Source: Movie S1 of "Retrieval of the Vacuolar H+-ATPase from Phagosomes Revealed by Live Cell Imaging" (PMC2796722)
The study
The authors use live confocal microscopy of Dictyostelium discoideum cells fed yeast to follow where the vacuolar H+-ATPase (V-ATPase, a proton pump that acidifies organelles) is located as phagosomes pass through the cell. Yeast are used because they are large and keep their shape.

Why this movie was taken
It covers the early stage, just after uptake. The cell (strain AX2-214 background) expresses VatM-GFP (green), a tagged transmembrane subunit of the V-ATPase, and mRFP-LimEΔ (red), a probe for filamentous actin. It has just phagocytosed a living Saccharomyces cerevisiae cell; no fluorescent label on the yeast is mentioned. Cells lie under a thin agarose layer. Single panel, Perkin-Elmer Ultra View microscope; green and red were excited sequentially. Images on this system were taken every 0.5 or 1 s; which applies here is not stated. No clock or scale bar is visible in the frames supplied.

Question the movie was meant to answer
How are the V-ATPase and filamentous actin distributed around a newly taken-up yeast, and does this change with time?

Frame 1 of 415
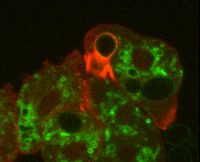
These Dictyostelium amoebae eat by wrapping particles in an actin-driven cup, sealing the membrane into a phagosome, and then stripping the actin coat and maturing the compartment. V-ATPase delivered to the phagosome pumps in protons, and in Dictyostelium acidification is known to begin within minutes of uptake. The pump resides mainly in endosomal membranes and in the contractile vacuole system, which expels water. The experiment asks when and how VatM reaches the new phagosome relative to actin loss.

The uppermost cell has just taken in its yeast, and the phagosome is still in its actin stage. LimE marks a continuous F-actin shell around the yeast, with a much denser mass on the side facing the neighbouring cells, probably left from cup closure or belonging to active cortex there. VatM is concentrated instead on vesicles and ring-shaped membranes around the nucleus, the VatM-free zone with diffuse LimE probe. Some VatM membranes already lie close to the phagosome, but no clear VatM coat surrounds it. The thin greenish inner rim is poor evidence for the pump, since yeast outside the cells show similar faint outlines, probably wall autofluorescence. Larger, VatM-poor vacuoles deeper in the cell may be older phagosomes that have lost their pumps.

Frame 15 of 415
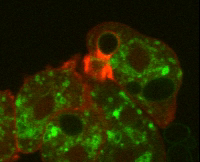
The cell has begun to strip the actin coat from its new phagosome, while the pump has not yet formed a coat there. Over roughly 7-14 s, the LimE shell thins and dims gradually around the yeast's free sides, whereas the dense mass at its base stays bright. General bleaching therefore cannot easily explain the loss; local depolymerisation outpacing new assembly probably does. The persistent mass suggests a separately maintained actin structure, perhaps where the cup closed or at the cell contact.

VatM membranes gather between the nucleus and the phagosome's base, ending up right against the dense actin. A faint VatM band also crosses that mass late in the interval, possibly membrane penetrating it, though overlap in depth is possible. With no clear increase around the yeast itself, this looks like approach rather than delivery. A VatM-ringed vacuole nearby shrinks and disappears, perhaps a contractile vacuole bladder emptying or leaving focus.

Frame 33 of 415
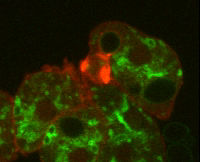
The cell continues uncoating its phagosome. Over these 18 frames (about 9-18 s), LimE around the yeast's free sides falls to a faint halo, and the dense actin at its base thins to a narrow bridge. Farther from the yeast, actin stays bright and consolidates into two compact clumps, strengthening the idea that it is maintained separately, perhaps as cortex or cell-contact actin.

VatM vesicles keep jostling between the nucleus and the phagosome's base, but no pump coat forms. Actin loss is therefore well advanced before visible V-ATPase accumulation; whether the actin physically holds vesicles back cannot be judged here.

Elsewhere, the brightest VatM structures change shape. A compact patch beside the large vacuole becomes a narrow strip, and one in the neighbour lengthens beside its nucleus. These are probably contractile vacuole membranes, known to be pump-rich and to flatten or tubulate, rather than pumps destined for this phagosome, although rotation through the focal plane could contribute.

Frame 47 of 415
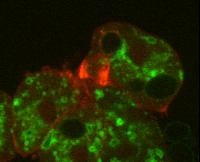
The cell has now brought VatM membranes directly against its phagosome, the closest approach so far. Pump-bearing membranes that were clustered near the base extend up the nucleus-facing side late in the interval, forming a dense streak beside the yeast. They occupy only that side, so this could be docking and the start of delivery, or vesicles crowded into the gap beside the nucleus; fusion cannot be resolved.

The actin bridge at the base fades to a diffuse remnant, so VatM gathers where actin is dwindling. Uncoating is not strictly one-way, however: a thin LimE arc and small spots become clearer on the yeast's far side, probably brief local reassembly. The two clumps away from the yeast persist, consistent with separate maintenance.

In the neighbour, the bright VatM strip shortens into a compact body, and a ring near this cell's outer cortex flattens and partly reopens. Both suit contractile vacuole remodelling, though focal movement could contribute.

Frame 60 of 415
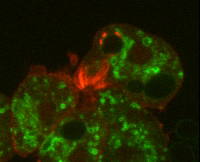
The cell is rebuilding actin on part of its phagosome while pump membranes line another part. On the side away from the nucleus, LimE condenses from a faint arc into several bright patches that appear one after another and persist over about 6.5-13 s. This is therefore more sustained than the brief reassembly I suggested earlier, and points to local nucleation on the phagosome membrane, though what triggers it is unknown.

VatM vesicles and rings now line the nucleus-facing side more fully, reaching up toward one actin patch. The actin-patched side still lacks an obvious VatM coat, so delivery, if it has begun, is one-sided; docking and fusion look alike here.

Below the phagosome, the two actin clumps join into a striated U-shaped band, so they are probably parts of one remodelling cortical or contact structure. Nearby, the left neighbour pushes out a small LimE-rich protrusion. In the lower neighbour, compact VatM bodies unfold into branched chains, consistent with contractile vacuole membrane tubulating.

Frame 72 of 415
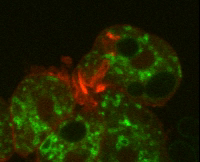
The cell shifts its phagosome abruptly inward, away from part of its actin. Between frames 62 and 66 (about 2-4 s) the yeast moves roughly half its width and indents the nucleus, then nearly stops. Most LimE patches stay behind, with diffuse LimE filling the gap and a new patch forming near the base. Actin could be pushing from behind, but microtubule motors or cytoplasmic flow could also pull the phagosome inward. My suggestion that the patches sit on the phagosome membrane is now less certain: they may have detached, or mark a loose membrane pocket behind the yeast.

The VatM vesicles in the path flatten into a smooth crescent between yeast and nucleus, which thins to a faint rim as VatM remains abundant below. Some pump may have fused and spread, but squeezing aside explains this equally well; no strong coat remains.

The U-shaped actin band separates again into rods and a compact body, so its join was transient.

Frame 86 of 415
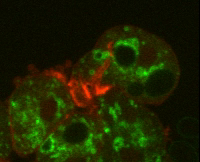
The cell is now gathering pump membranes onto its phagosome, the first strong evidence of delivery rather than mere approach. Over about 7-14 s, VatM consolidates from scattered vesicles into an arc that follows the yeast's outer and nucleus-facing sides, then thickens into a lumpy cap by the end. A thinner VatM rim extends around the base, clearly brighter than the faint outlines of yeast outside. The close fit suggests docking and some fusion, but the thick part probably includes vesicles or cisternae still stacked against the phagosome; their membranes cannot be separated here.

The leftover LimE patches gather into a short rod along the opposite side, which then shrinks. VatM is weakest there, so pump and actin remain largely segregated, although this does not show that actin excludes vesicles.

Beyond the rod, a VatM-ringed vacuole opens, while the VatM patch by the large vacuole stretches into a strip. Both suit contractile vacuole remodelling, though the new ring could be an endosome.

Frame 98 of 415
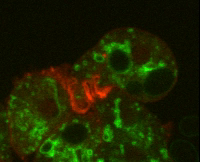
The cell is clearing nearly all remaining actin from around its phagosome while the pump coat becomes more continuous. The diffuse LimE tract linking the phagosome to the contact-zone actin fades steadily and retracts over about 6-12 s. The contact actin stays bright, so disassembly is local. Beside the phagosome, the last LimE condenses into a spot, briefly lengthens into a short rod pointing at a VatM-ringed vacuole, then shrinks. This may be actin nucleated on one of the two membranes, or a remnant trapped between them; no fusion is visible.

VatM now traces a thin, close-fitting rim around the base and weakly along the formerly actin-rich side, as expected if pumps are entering the phagosome membrane. The outer cap, in contrast, spreads sideways and breaks into lumps, so much of it is probably still attached vesicles or cisternae.

In the left neighbour, patchy VatM beside the nucleus becomes a long, thin strip, and in the lower neighbour clusters align into a column, both consistent with contractile vacuole flattening or tubulation.

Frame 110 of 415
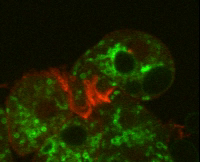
The phagosome now gathers most of its pump membranes on the side that recently held actin. Over about 6-12 s, the VatM cap shifts from the outer side toward the cell contact and thickens into a meshwork with strands reaching into the cytoplasm. Actin has thus given way to pump membranes there. The strands suggest that tubules or chained vesicles are still feeding or clinging to the phagosome, so not all of this VatM lies in its membrane.

The old LimE spot fades, while another appears on the nucleus-facing side, grows and travels around the yeast in the same rotational sense as the cap. The phagosome may be turning with both attached, though independent remodelling is possible. The adjacent VatM-ringed vacuole flattens and vanishes as a ring, possibly by collapsing, merging or leaving focus.

In the lower neighbour, a VatM column stretches into a long strip, then breaks into smaller bodies, consistent with contractile vacuole tubulation and fragmentation.

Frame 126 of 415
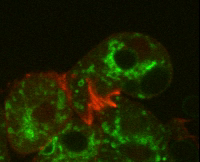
The phagosome moves its pump coat toward its base while a small actin spot beside it disappears. The LimE spot between the VatM cap and the nucleus enlarges, then fades and is gone from this plane by about 6-12 s into the interval. The strands reaching into the cytoplasm shorten as the cap becomes denser, and late in the interval VatM thickens around the base, joining visually with membranes beside the large vacuole. Membranes are probably being drawn in and docking, but distinct rings at the cap's edge show that many vesicles have not merged. The nucleus-facing and outer side, which lay under the cap earlier, loses over 40% of its VatM signal as the cap moves off. So much of the early cap was either not yet fixed in that membrane or was carried round as the phagosome turned, and actin loss alone does not ensure dense VatM there.

At the contact, the U-shaped LimE band thins along its outer arm while small VatM rings accumulate in the lobe it encloses. The lobe seems continuous with the feeding cell's cytoplasm, so this actin is probably that cell's cortex in an extension wedged between neighbours.

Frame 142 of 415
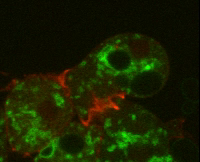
The phagosome keeps its pump coat while actin briefly re-forms at the coat's edge. LimE reappears as small spots between the VatM cap and the nucleus, peaks a little past midway through the interval, and dims by about half over the final 3-6 s. Pump arrival therefore does not end local actin assembly, though a remnant rotating into focus is possible.

Midway, VatM forms a smooth, close rim around the base as a cluster of vesicles separates from it. That supports pump in the phagosome membrane itself, beneath loosely attached vesicles. The cluster then partly rejoins the base and partly scatters, so association is reversible and not every contact ends in fusion.

The VatM strip beside the large vacuole shortens into a compact body, probably contractile vacuole remodelling. At the contact, the actin arm reaching into the feeding cell fades and retracts while the prongs at the cell boundary stay bright, consistent with selective disassembly of cortical actin.

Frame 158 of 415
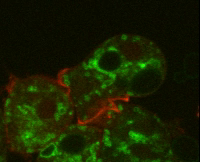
The phagosome now holds its pump coat with no distinct actin around it; the last LimE trace at the coat's edge goes early and does not return in this plane. Midway, over about 4-8 s, the VatM meshwork draws into a smoother, thicker rim around the contact-facing side and base, strengthening the case for pump in the phagosome membrane. The outer material then stretches into a tail toward the contact as the yeast shifts away from the nucleus. Late on, an elongated VatM loop in the cytoplasm meets the base through a short strand. This could be a vesicle or tubule docking, or membrane being pulled away; fusion is not resolved.

At the contact, jagged LimE sharpens into a thin, nearly continuous line with a fading haze on the feeding cell's side, probably cortex flattening along the boundary. The left neighbour's compact VatM body opens into a ring, then partly flattens, consistent with a contractile vacuole filling and collapsing.

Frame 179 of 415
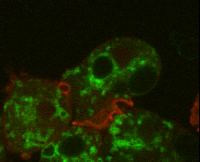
The feeding cell now encloses its phagosome in a nearly complete pump coat. VatM closes along the nucleus-facing side, which had become thinly coated after the dense cap moved away, and by about two-thirds of the interval a thin, smooth rim follows the whole yeast outline. This continuity favours pumps in the phagosome membrane itself, through fusion and lateral spread, although a flattened layer of docked cisternae could look similar. Lumpy VatM still gathers at the base, so delivery is probably continuing. No actin coat returns.

At the contact, the thin LimE line broadens into a diffuse sheet, and its brightest edge shifts toward the lower neighbours. The feeding cell's cortex is thus probably extending between or over them rather than just flattening, though a tilting interface is possible. In the lower neighbour, VatM membranes line up into a column reaching this actin. At the left contact, curved LimE closes into a small VatM-free ring, perhaps a bleb filling a dent in the feeding cell's edge, or a macropinocytic cup in cross-section.

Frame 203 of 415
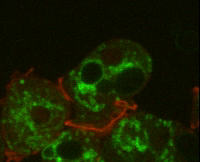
The phagosome keeps its pump coat as the cell rearranges the extra membranes at its base. A thin, smooth VatM rim stays fitted to the yeast while the cell's contents shift, whereas the material below it changes constantly. VatM vesicles, including a larger ring, first gather there, and over the last 4-8 s part of the cluster stretches into a looped chain reaching into the cytoplasm. This contrast supports two pools: pump in the phagosome membrane, and mobile vesicles or tubules docking or departing. The direction of pump traffic cannot be read from this, and no LimE coat returns.

At the left contact, the small LimE ring is replaced by a single line. A bright line forms over about 1-2 s on the side facing the neighbour, and the older inner arc fades over the next 5-10 s without moving inward. That argues against a completed macropinosome and fits a small bleb: in Dictyostelium, blebs rebuild cortex at the new edge and leave the old one behind as a fading F-actin scar (PMC7007555). At the lower contact, the diffuse LimE sheet narrows and its kinks straighten; cortical tension or a changing interface tilt could explain it.

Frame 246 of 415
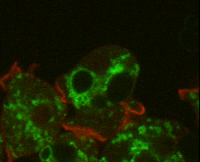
The phagosome retains its full pump coat while the cell draws most of the loose membranes nearby back to it. The looped VatM chain breaks up within the first third of the interval. Its fragments thin out as the cluster at the phagosome's base enlarges, leaving that side of the cytoplasm with only a few scattered vesicles. So the chain was probably not a net departure, though some pieces may have left focus. Early on the basal mass is dense. It then shows elongated loops and finally a honeycomb of small rings, so many of these membranes remain unmerged vesicles or tubules. The smooth rim persists and no LimE coat returns, so pump retention here needs no visible actin shell.

At the lower contact, the feeding cell pushes out a bleb between its neighbours at the start of the interval. A bulge about a quarter of a yeast wide fills with diffuse LimE within about 1-2 s, a new LimE line brightens along its outer edge, and the old line behind it fades over about 8-16 s. The old cortex is thus probably left as a scar while a new one is built. The LimE there later broadens into a sheet. The actin hook beside it swells into a loop; a VatM vesicle at its neck, then inside it, favours a cytoplasm-filled protrusion over a macropinocytic cup.

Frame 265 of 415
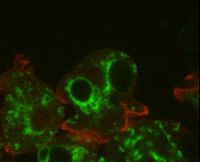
The phagosome keeps its smooth pump coat while the cell moves the extra membranes around it. Over about 9.5-19 s, the honeycomb of VatM rings at its base spreads toward the large vacuole and becomes a denser, finer meshwork, leaving little more than the thin rim on the outer side. The rings may be flattening or merging, though finer membranes moving into focus would look similar. About two-thirds through, a VatM tail stretches from the mesh into the cytoplasm, appears as a loose loop, then is lost from view: another brief tubule or vesicle excursion of unclear direction. No LimE coat returns.

Beside the large vacuole, the compact VatM patch quickly unfolds along its surface, briefly reaching the cortex, then settles as a narrow band on the nucleus-facing side. This one-sided layer is probably contractile vacuole membrane flattening against the vacuole, not pump returning to its membrane.

At the left contact, LimE abruptly fills a dent in the feeding cell's edge over about 1-2 s and the dense arc behind it then fades, probably another small bleb. The actin hook lengthens with its VatM vesicle still inside, supporting a protrusion, and its LimE stays brightest at the tip.

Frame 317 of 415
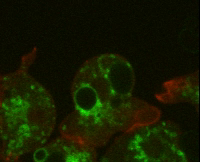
The phagosome keeps its thin pump rim while the feeding cell reshapes around it, so retention survives considerable cell movement. Loops of VatM membrane extend from the basal mesh and break away, but by the end a smaller, dense cluster hugs the base, with faint strands reaching toward the protrusion. These may be tubules, with traffic direction still unclear. No LimE coat returns.

The VatM band beside the large vacuole now gives the clearest contractile vacuole behaviour. A ring opens at its upper end and enlarges as the band shortens to a spot, then collapses into a clump; a strip re-forms and a larger, dim loop appears. This suits membrane shared between bladder and flattened network, though water expulsion is not visible.

The cell's left edge loses its cortical LimE and pulls away from the neighbour. At the actin hook, the cell extends by a bleb. About two-thirds through the interval, a rounded, VatM-free lobe fills the notch below the hook almost within one frame, LimE stays behind as a bright arc across its base, and a new LimE rim brightens at its edge over the next 5-10 s. The basal arc then fades, as expected for the old cortex left as a scar (PMC7007555). Pressure, rather than actin pushing at the tip, therefore probably drives this extension.

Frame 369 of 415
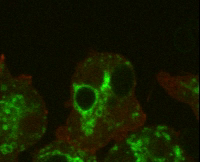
The feeding cell keeps its phagosome fully pump-coated, with no LimE shell returning, while continually remodelling the surrounding membranes. The basal VatM mesh first draws out into fine strands, then extends a long tail into the cytoplasm, broadens into a mesh and ends as a beaded column. Small rings persist in it, so many membranes remain unmerged, and repeated extension and regathering suggests transport along tracks, probably microtubules, without showing net delivery.

Between nucleus and large vacuole, VatM spots condense into a strip and then a bright, thick band. This probably reflects contractile vacuole membrane folding together. It comes to lie against the phagosome's mesh, but continuity between the two cannot be resolved.

The actin scar across the bleb's base shrinks to a short line, then a spot at the cell edge, and disappears by about two-thirds through. VatM vesicles are then scattered through the lobe, so the bleb has become ordinary cell body. New rounded, VatM-free lobes appear within a few seconds each, a small one beside the phagosome near midway and a larger one farther along that edge near the end, and both look like further blebs. The left neighbour retracts its LimE-rich protrusion, while the right neighbour's ragged actin front becomes smoother and dimmer.

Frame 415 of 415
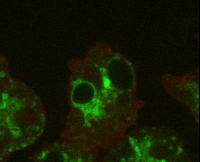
The phagosome ends the movie still fully pump-coated and without a LimE shell, while the feeding cell draws the loose membranes back to it. The VatM tail lengthens briefly and sends out a side strand, then shortens from about midway. It ends as a compact mesh of small rings at the base, reaching toward the large vacuole. As the mesh shifts, the thickened nucleus-facing side is reduced to a thin, smooth rim, further support for pump in the phagosome membrane beneath a mobile, loosely attached pool.

The cell also changes where it protrudes. Rounded, LimE-containing, VatM-free lobes emerge one after another from the edge away from the neighbours. The first two each reach nearly full size in about 1-3 s and then barely grow, although the topmost later broadens. Such abrupt, rounded expansion favours blebs over pseudopods, which extend more slowly and steadily (PMC7007555); compression under the agarose probably promotes them. Meanwhile the lobe corner retracts and its VatM ring moves inward, then is lost from view.

Across the movie, actin loss precedes stable pump accumulation, which then persists for roughly 2-4 min. Acidification itself was not measured.

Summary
*Dictyostelium* seals its prey inside an actin-coated phagosome, strips the actin, then acquires V-ATPase, which is known to acidify the compartment. Times assume 0.5-1 s per frame, counted from the first frame, as uptake itself was not seen.

The feeding cell begins with a continuous LimE shell around its yeast, which fades to a faint halo by about 16-32 s (frame 33). VatM membranes gather near the nucleus-facing side, but no coat forms. Patchy actin returns, and the phagosome moves abruptly inward at about 31-65 s (frames 62-66). VatM then builds a one-sided cap by 43-85 s (frame 86). The cap moves around the yeast toward the base as a dense, lumpy coat by 63-125 s (frame 126), leaving the nucleus-facing side thin until a nearly complete smooth rim forms by 1.5-3 min (frame 179). Small LimE spots recur until about frame 146. The pump rim then persists to the end, at 3.5-7 min, while VatM vesicles and tubules keep regrouping at its base and the cell repeatedly blebs at its edges. The last stages of pump delivery probably involve both fusion and lateral spread.

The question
The movie answers this clearly for the order of events, but only partly for mechanism. F-actin surrounds the new phagosome while VatM lies on separate cytoplasmic membranes (frame 1). Actin is largely lost before VatM accumulates (frames 33-72). VatM arrives asymmetrically, first as clustered membranes (frames 86-126), then as a continuous rim (frames 179-415). Brief, local actin reassembly overlaps with pump arrival but mostly occupies different parts of the surface. Averages over many yeast phagosomes likewise show VatM accumulating soon after uptake (PMC6382210). One optical plane cannot separate docking from fusion, or show whether actin blocks delivery. It covers one phagosome, without a pH measurement, so neither typical timing nor pump activity is established.

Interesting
1. VatM membranes repeatedly extend from and return to one side of the phagosome, even after its rim is complete (frames 203-415). They could be a reserve for continued delivery, or recycling tubules moving on microtubules. The movement is clear, its direction uncertain. Photobleaching the rim or mesh separately, tubulin imaging and nocodazole would test this.

2. Actin patches form beside the largely uncoated phagosome just before it jumps inward (frames 60-72). Actin could push it, but motors or cytoplasmic flow could pull it; confidence is low. Fast volumetric imaging of Arp2/3, with acute Arp2/3 inhibition or microtubule disruption, would distinguish these.

3. A large vacuole stays mostly VatM-poor while the nearby phagosome holds its coat, and a bright VatM structure remodels beside it. This suggests compartment-specific pump retention; *Dictyostelium* phagosomes are known to reneutralise before exocytosis (PMC6382210). The contrast is clear; the vacuole's identity as an older phagosome and the structure's as contractile vacuole are guesses. Dajumin, fluid-phase dextran and longer tracking could identify both.

